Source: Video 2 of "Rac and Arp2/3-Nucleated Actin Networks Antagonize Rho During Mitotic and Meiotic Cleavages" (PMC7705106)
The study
The authors manipulate Rho, Rac and the Arp2/3 complex in sea urchin embryos and sea star oocytes, and film actin and cell shape during mitotic and meiotic divisions.

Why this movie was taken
It belongs to the basic description of actin in the first division cycle, and is the Rho-inactivated counterpart of a control movie. A fertilized egg (Lytechinus pictus in the movie caption; the related figure legend says L. variegatus) was co-injected with recombinant Lifeact-GFP, which labels actin filaments (white), and C3 transferase, which inactivates Rho. Single panel, single confocal plane, greyscale, 512 x 512 pixels. The paper describes Lifeact label around the nucleus, in the cytoplasm, in the cortex under the membrane, and in surface microvilli and their rootlets. Images every 30 s, 80 frames, so about 40 min if no frames were dropped. No clock or scale bar is visible in the first and last frames.

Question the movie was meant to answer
With Rho inactivated, what do the different actin populations and the cell's shape do over the first division cycle?

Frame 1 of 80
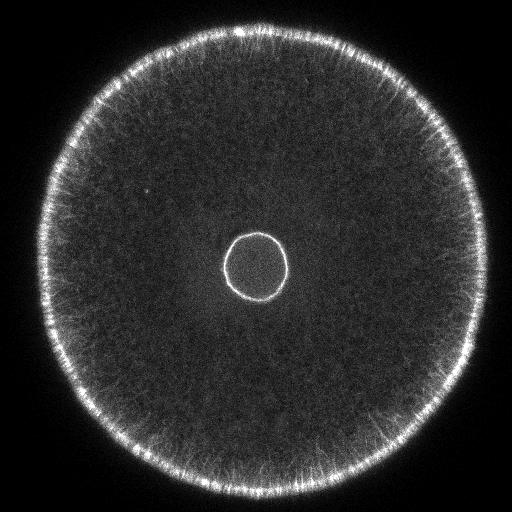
This fertilized sea urchin egg is a single large cell approaching its first division, and it holds several actin populations that Lifeact-GFP reports together. Actin filaments bundle inside surface microvilli, send rootlets into the cytoplasm, form a thin cortex under the membrane and surround the nucleus. In normal eggs, the nuclear envelope breaks down at mitotic entry, a spindle assembles, and at anaphase the spindle directs Ect2 to activate Rho at the equator. Rho then drives formin-based actin assembly and, through Rho kinase, myosin II contraction, so a furrow cuts the cell in two. C3 transferase ADP-ribosylates Rho and blocks this signalling, so the movie asks which actin changes follow the cell cycle without Rho, and which need it.

The egg is now before nuclear envelope breakdown, in interphase or early prophase: a continuous, sharp Lifeact shell encloses one roughly central nucleus, which probably is the zygote nucleus after pronuclear fusion. The cell is nearly round, with no furrow. Its surface actin is dense all around, striated at right angles to the membrane as packed microvilli would be, and fine rootlet-like filaments reach inward. If C3 is already active, this microvillar and perinuclear actin can persist without Rho activity, at least up to this point.

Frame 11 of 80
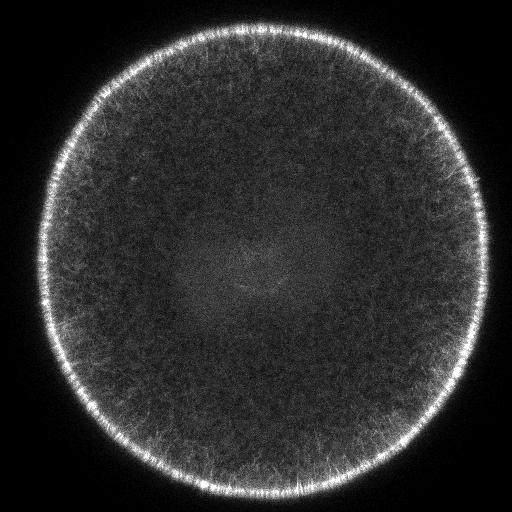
The egg enters mitosis and breaks down its nuclear envelope over about 5 min, losing the perinuclear actin shell with it. The round shell buckles within the first minute and folds deeply on one side while still largely continuous. It then dims steadily, until only faint arcs remain. Mitotic kinase activity (Cdk1) probably drives lamina and pore disassembly; in other cells, dynein pulling on the envelope along centrosomal microtubules produces similar folds, though microtubules are unlabelled here.

A diffuse Lifeact haze now spreads to both sides of the former nucleus, probably marking the forming spindle and its asters, although it could be unbound probe rather than filaments.

The microvillar layer persists as a more even band, while the longest rootlets become less distinct and short filaments speckle the outer cytoplasm. The cell stays round. If C3 is active, mitotic entry and loss of perinuclear actin do not require Rho; furrowing remains untested.

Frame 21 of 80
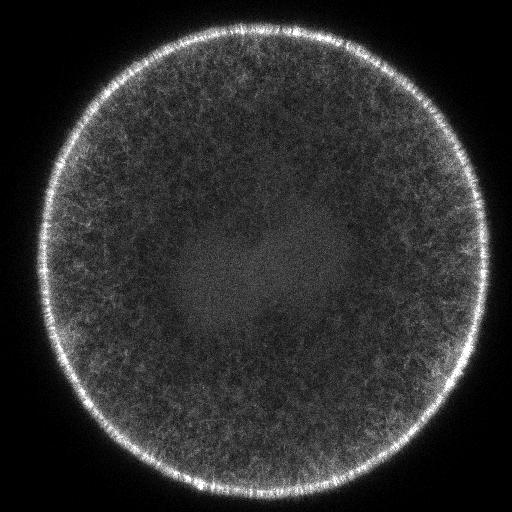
The egg moves on through mitosis with its spindle probably assembled, while actin filaments redistribute in the outer cytoplasm. The last arcs of perinuclear actin vanish within about 2 min, and the haze settles into two lobes joined at the former nuclear site, as two asters flanking a spindle would look. Its smooth texture, without resolvable filaments, favours unbound probe filling a region from which yolk and organelles are excluded, rather than a dense actin network.

Nearer the surface, the long radial rootlets gradually give way to a mottled mesh that reaches deeper into the cytoplasm, leaving a darker zone around the lobes. Rootlet filaments are probably being disassembled or released and new filaments nucleated, perhaps by Arp2/3; the movie cannot separate these. The microvillar layer persists, somewhat thinner and less coarsely beaded.

If C3 is active, this reorganization proceeds without Rho. The egg remains round, but anaphase is not evident, so the absence of a furrow is still uninformative.

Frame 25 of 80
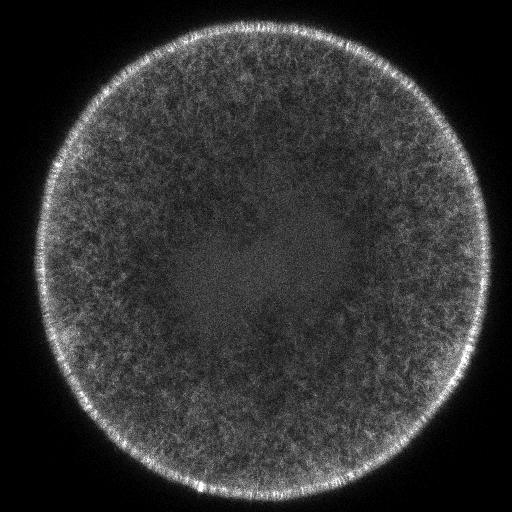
The egg continues to shift its actin balance from the surface toward the cytoplasm, still without an anaphase sign or shape change. Over these 2 min the microvillar layer dims, mostly in the last minute, and its dense band loosens into a slightly wider, finely striated fringe. Meanwhile the cytoplasmic mesh becomes finer, more even and somewhat brighter, and fills more of the outer cytoplasm. Microvillar cores may be loosening or lengthening as their bundles lose filaments, while cytoplasmic filaments assemble from a shared actin pool. Lifeact could also simply redistribute between the two, and a small focus shift could soften the rim.

The two smooth lobes stay in place but stand out less, partly because the surrounding mesh has brightened. They have not clearly moved apart, so the spindle is probably still in metaphase or only near anaphase onset. If C3 is active, this exchange does not require Rho; the round outline still says nothing about furrowing.

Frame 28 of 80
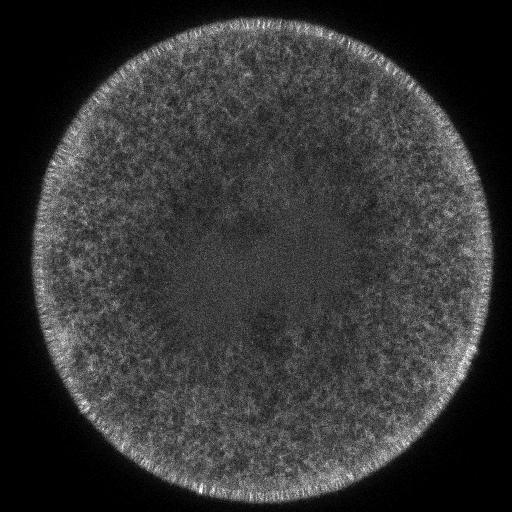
The egg continues to move actin out of its surface layer, and its microvilli now look longer and less densely filled. Over these 90 s the compact bright rim gives way step by step to a wider, dimmer fringe of separate radial striations, and the egg's outline moves outward slightly, by a percent or two. This supports microvillar lengthening over simple loss of filaments, although a small focus shift could add to both changes.

The cytoplasmic mesh brightens and spreads inward, with diffuse patches building up just beneath the fringe. Filaments are probably being shed from microvillar cores and assembled deeper, but total actin was not measured.

The two smooth lobes lose their sharp edges and blend into a broader central haze with the mesh encroaching on it. Asters enlarging near anaphase onset would look like this, but no chromosome separation is visible. If C3 is active, the surface remodelling does not need Rho. The egg is still round without a furrow.

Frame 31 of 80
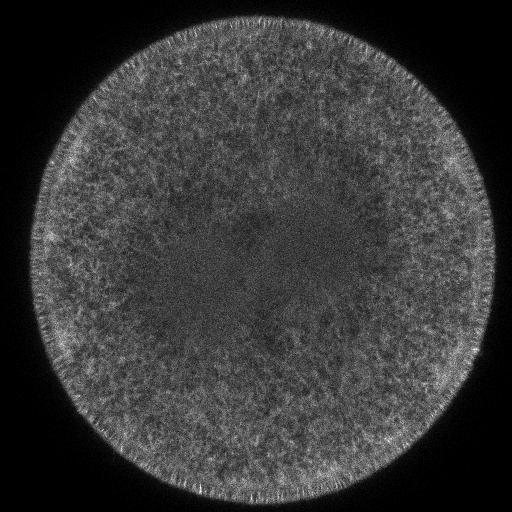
The egg keeps dismantling its dense surface actin shell, probably around anaphase onset. Over these 90 s the microvillar layer falls to about the brightness of the cytoplasm and resolves into separate, thin radial cores, with only a few still bright. The diffuse actin patches that lay against the fringe now sit deeper, with a dimmer band opening between them and the surface. Filaments may be released from the cores and rootlets and carried inward, perhaps along astral microtubules; loss near the surface with new assembly deeper would look the same. If C3 is active, Rho-driven myosin contraction is an unlikely cause.

Actin mesh fills more of the cytoplasm, while the smooth central region lengthens by about 7% and shows two lobes again, with darker notches at its waist. Separating or enlarging asters would explain this, but chromosomes are unlabelled. The egg widens by about 1% in every direction, so it swells or lengthens its microvilli rather than elongating along the lobe axis. Its equator shows neither actin enrichment nor a furrow, but it may still be too early for either.

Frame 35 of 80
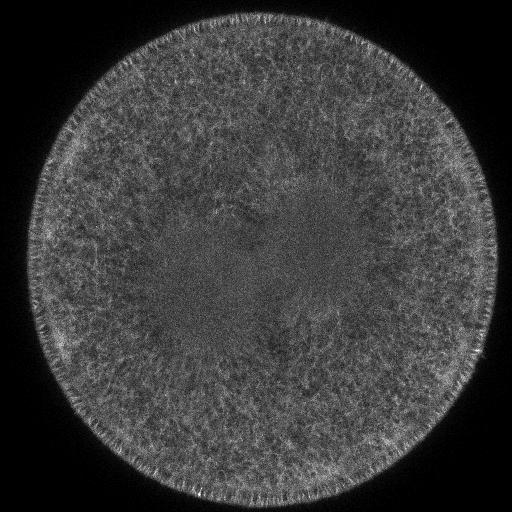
The egg is now building longer, more distinct filaments in its cytoplasm, and its cytoplasmic actin is near its maximum, while the surface changes that came before slow down. Over these 2 min the blotchy mesh sharpens into fine, partly linear strands. The patches beneath the microvillar layer fade and blend into the mesh, though some persist behind the dimmer band. Filaments are probably elongating or bundling from the freed actin pool; with Rho blocked, Arp2/3 or Rho-independent formins could nucleate them.

Strands gather along the lobe margins, especially on both sides of the waist, and some point outward from the lobes. Astral microtubules could align or exclude them. The lobes become rounder and more sharply notched between them, which fits asters enlarging in anaphase or later, but chromosomes remain unseen.

Thin microvillar cores persist. The outline expands about 1% in both directions, so it gives no evidence of elongation; the companion control egg widens too as its mesh builds, so Rho is probably not needed for this. The surface beside the waist shows no actin band or ingression. The control is equally round when its mesh peaks and furrows only 4 to 5 min later, so this absence is not yet a Rho effect.

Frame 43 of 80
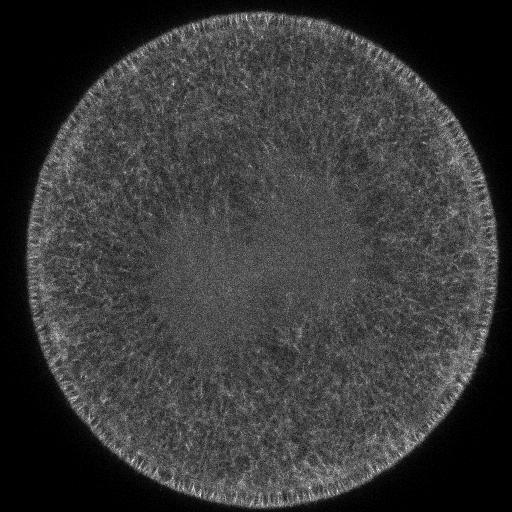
The egg is now reorganizing its cytoplasmic actin radially around the two lobes, while its microvilli regain some filaments but the cortex beneath them does not. Over these 4 min the blotchy mesh thins and dims, and many remaining strands point outward from the lobe margins, separated by dark streaks. Growing asters probably impose this pattern, with microtubules aligning the filaments or the yolk and organelles between them; in frog egg extracts, actin filaments move outward together with separating asters (PMC7759381). Strands beside the waist become straighter and more distinct for about 2 min, then thin out.

The microvillar cores brighten slightly and look longer and more continuous around the whole surface. Filaments are probably disassembling in the cytoplasm and reassembling in the cores, perhaps as Cdk1 activity falls. A dim gap persists just beneath the cores, however. In the companion control egg, this is when a thin, continuous cortical actin shell re-forms under the microvilli, already nearly three times brighter than the cytoplasm. If C3 is active, microvillar recovery does not require Rho, but prompt rebuilding of the cortical shell probably does; one egg of each kind cannot settle this.

The lobes stand out more but do not separate further. The outline remains round, with no equatorial actin band. The control begins to furrow 4 to 5 min after its cytoplasmic actin peaks, so a furrow would only now be coming due.

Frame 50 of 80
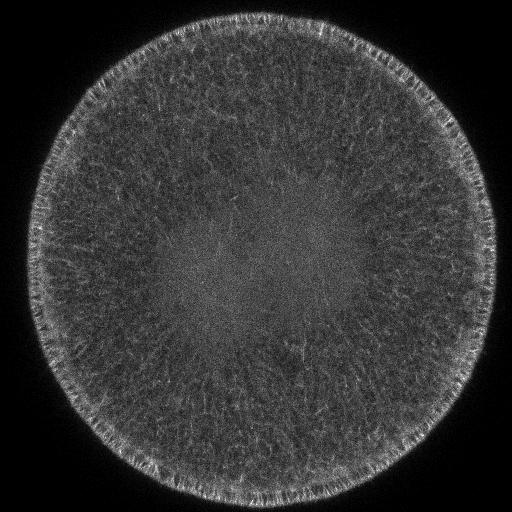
The egg continues to rebuild its surface actin as the cytoplasmic mesh declines, but it does so mostly over the two spindle poles and forms no furrow. Over these 3.5 min the microvillar cores brighten gradually around the whole circumference, and the patchy actin beneath them merges into a more continuous band at their bases. This band gains about 12% facing the poles and nothing at either side of the equator. Filaments are probably being assembled or anchored at the cores' inner ends, perhaps promoted where asters lie nearest the surface. A few short radial strands reach inward from this band, perhaps early rootlets, but most long rootlets have not returned.

The cytoplasmic mesh becomes sparser, leaving fine strands that still radiate around the lobes, so astral organization probably persists. The lobes stay close to where they were, but their margins soften, the notches at the waist become shallower, and a few faint filaments appear inside them. Asters starting to disassemble at mitotic exit could explain this, as could regrowing actin or organelles entering the region.

The egg stays round. The companion control egg elongates and furrows 4 to 5 min after its cytoplasmic actin peaks, a stage this egg reaches within this interval, at about 22 min. Furrowing is therefore probably overdue by its end. If C3 is active, slow microvillar and basal recovery proceeds without Rho, while cleavage does not.

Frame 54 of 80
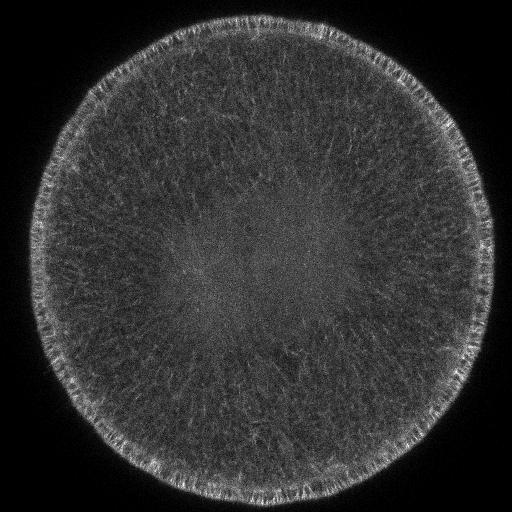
The egg extends its surface recovery inward, joining the microvillar bases into a nearly continuous actin band over its poles while the cytoplasmic mesh keeps thinning. Over these 2 min the microvillar cores themselves change little; the gain is in the layer beneath them, where filaments are probably crosslinking the bases or seeding new rootlets. A few short strands already reach inward from it. The equatorial surface does not share this gain: its basal layer stays weak on both sides and slips slightly on the side nearer the waist notch. This is the reverse of the equatorial enrichment expected in a furrowing egg.

The remaining cytoplasmic filaments run straighter and more radially from the lobes, so astral microtubules probably still organize the cytoplasm. The lobes contrast less with their surroundings and their edges fray into fine streaks, which fits asters spreading or starting to disassemble.

The outline shrinks by about 1%, and its edge becomes slightly faceted, with a shallow flattening at one equatorial side. Recovering cortical tension could explain this, acting on a surface that is weaker where it holds less actin; focus drift or outside contact could contribute. The flattening does not deepen into a furrow. If C3 is active, polar surface actin is rebuilt without Rho, and without cleavage.

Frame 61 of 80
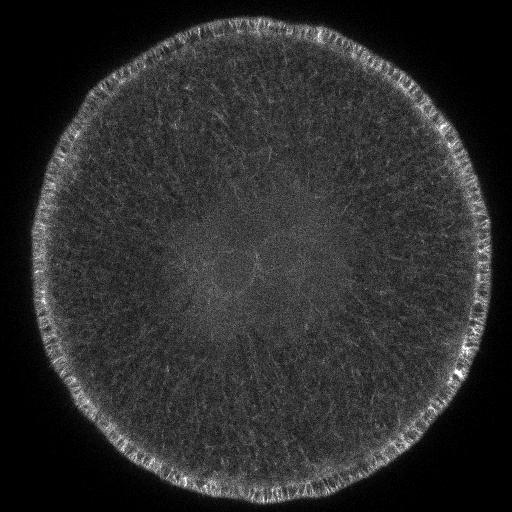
The egg is exiting mitosis without dividing, and it has begun to rebuild perinuclear actin. In roughly the last 2 min, a thin, nearly circular Lifeact outline emerges in one lobe near the waist, with a short, brighter segment on the side facing the other lobe. A fainter arc beyond that segment suggests a second outline close beside it. These are probably daughter nuclei reforming their envelopes and acquiring actin shells, which would make the egg binucleate, but chromosomes are unlabelled and the second outline is incomplete. This supports the reading of the lobes as asters in late mitosis. In the companion control egg, nuclear outlines return about 8 min after furrowing starts, so cleavage here has failed rather than being late.

The actin band at the microvillar bases becomes brighter and more continuous over the poles, while the microvillar cores dim at both equatorial sides, most on the flattened one. The equator is thus losing surface actin as the rest gains it. Cytoplasmic strands thin further but stay largely radial. The outline shrinks by another 1% or so and becomes gently scalloped at several places. Uneven cortical tension could explain this, but no site ingresses as a furrow. If C3 is active, nuclear actin and polar surface actin recover without Rho, whereas cleavage does not.

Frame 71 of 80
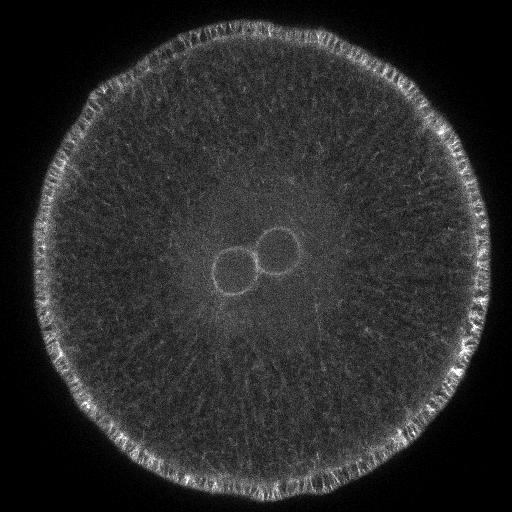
The egg completes mitotic exit as a binucleate cell: two daughter nuclei now each carry a closed actin shell and lie in contact within undivided cytoplasm. The first nucleus's shell brightens steadily over these 5 min. The second completes its fainter outline within about a minute of the first, perhaps from slower envelope assembly or because it sits slightly off the focal plane. Both stay in place, so they probably lie close because no membrane separated them and spindle elongation was limited.

The two lobes merge into a dimmer central haze, with faint radial strands and a few long straight filaments around it, as if asters persist but are losing their boundary.

The surface actin becomes more uneven. The basal band still gains slightly over the poles, but the microvillar cores lose about a fifth of their signal at the flattened equatorial side and about a tenth at the opposite one. The flattening becomes slightly concave, by less than 1% of the egg's radius, with similar shallow dips elsewhere. It coincides with the spindle equator and with the loss of surface actin, so it probably marks a weakened surface that buckles as the egg shrinks rather than a contracting furrow, although weak residual Rho is possible. If C3 is active, nuclear actin assembly does not require Rho, whereas cleavage does.

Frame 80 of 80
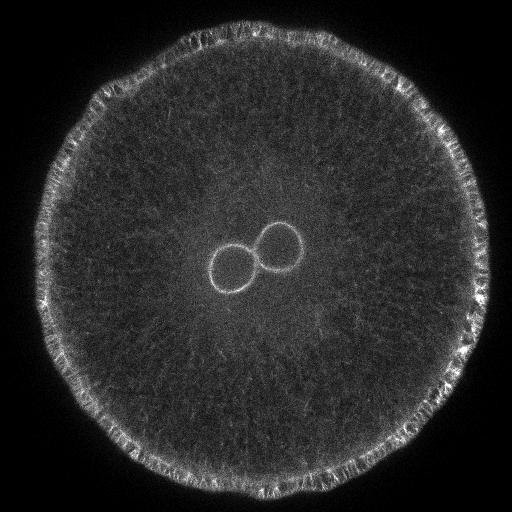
The egg settles into interphase as a single binucleate cell, and its two nuclei continue to mature. Over these 4.5 min both actin shells brighten steadily, and the second nearly catches up with the first, so its earlier lag was probably a delay in assembly or focus rather than a lasting difference. The nuclei themselves widen by only 1 to 3%, but their centres move about 8% farther apart, so they go from being pressed together to just touching, without visibly fusing. Rounding of the nuclei or a weak outward pull by the asters could do this.

The radial cytoplasmic strands become shorter and fainter, and the central haze loses its boundary, so astral organization is probably weakening. Filaments or monomers released there could feed the nuclear shells. The microvillar layer and its basal band persist, with cores gathered into tufts in places, but the long rootlets have not returned.

The concavity at the actin-poor equatorial side deepens more than twofold, to nearly 2% of the egg's radius, while the other dips stay about as shallow as before. It remains one-sided, without actin enrichment and long after a furrow was due, which favours local buckling of a weakened surface over delayed cleavage. If C3 is active, perinuclear, cytoplasmic and microvillar actin cycle without Rho, while cleavage fails.

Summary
The egg cycles actin among nuclear, cytoplasmic and surface populations as it passes through one mitosis without dividing. At 0 min, Lifeact marks a closed perinuclear shell, a dense microvillar layer and inward rootlets. The nuclear envelope breaks down by about 5 min, as the shell buckles, folds and fades. By 10 to 12 min the long rootlets give way to a cytoplasmic mesh surrounding two smooth lobes, probably spindle asters. From about 11 to 17 min the surface layer dims into separate cores while the mesh fills the cytoplasm, probably through exchange within a shared actin pool. The exchange then partly reverses: from about 18 to 27 min the mesh thins into strands radiating from the lobes, while microvillar cores brighten and a band forms beneath them, mainly over the spindle poles. The equatorial surface gains no such band and later loses microvillar actin. Two nuclear actin outlines emerge at about 28 to 30 min and are closed by about 32 min. At 39.5 min the egg is undivided and binucleate, with a scalloped surface. Falling Cdk1 activity probably drives the recovery, but was not measured.

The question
With the companion control egg, this movie answers most of the question. Perinuclear actin disappears and returns (frames 1, 11, 61 to 80), cytoplasmic actin rises and falls (25, 35, 54), and surface actin falls and partly recovers (25 to 35, 43 to 54). The control shows the same sequence, so these cycles do not appear to need Rho. Cleavage does: the control elongates and furrows 4 to 5 min after its cytoplasmic actin peaks, and its nuclear outlines return about 8 min after furrowing starts. This egg stays nearly round through both stages, forms no equatorial actin band and becomes binucleate. A second difference is in the cortex. Within 5 min of its mesh peak, the control builds a thin, continuous actin shell under its microvilli, nearly four times brighter than the cytoplasm. Here a dim gap persists at that stage, and the later band is broad, only about twice as bright as the cytoplasm and weakest at the equator. Prompt cortical rebuilding therefore probably needs Rho too. One egg of each kind in one plane, perhaps of different species, and unmeasured C3 activity limit both conclusions.

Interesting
First, surface actin recovers over the spindle poles but not at the equator, where cores dim on both sides from about 27 min and one side becomes concave. The pattern is clear in this plane; its cause is not. Asters may promote polar assembly, or an equatorial signal may clear microvillar actin without Rho to replace it. In mammalian cells, astral microtubules instead reduce polar actin (PMC8065111). Imaging several eggs in three dimensions with microtubule and Rho activity markers, and moving or removing the asters, would test this.

Second, the egg's outline widens by about 5%, mostly between 12 and 18 min, then returns. The control widens similarly, with its cortex moving outward and its microvilli lengthening, so Rho is probably not needed for either. Cortical softening and slight flattening remain possible; volume imaging and tension measurements would separate them.

Third, the two nuclei re-form in contact and remain so without visibly fusing, whereas the control's lobes move well apart as it divides. Limited spindle elongation, or nuclei held back without a membrane between them, could explain this. Their contact in this plane is fairly certain; the cause is not. Tracking chromosomes and centrosomes in three dimensions, alongside eggs blocked from cleaving by myosin inhibition, would distinguish these.

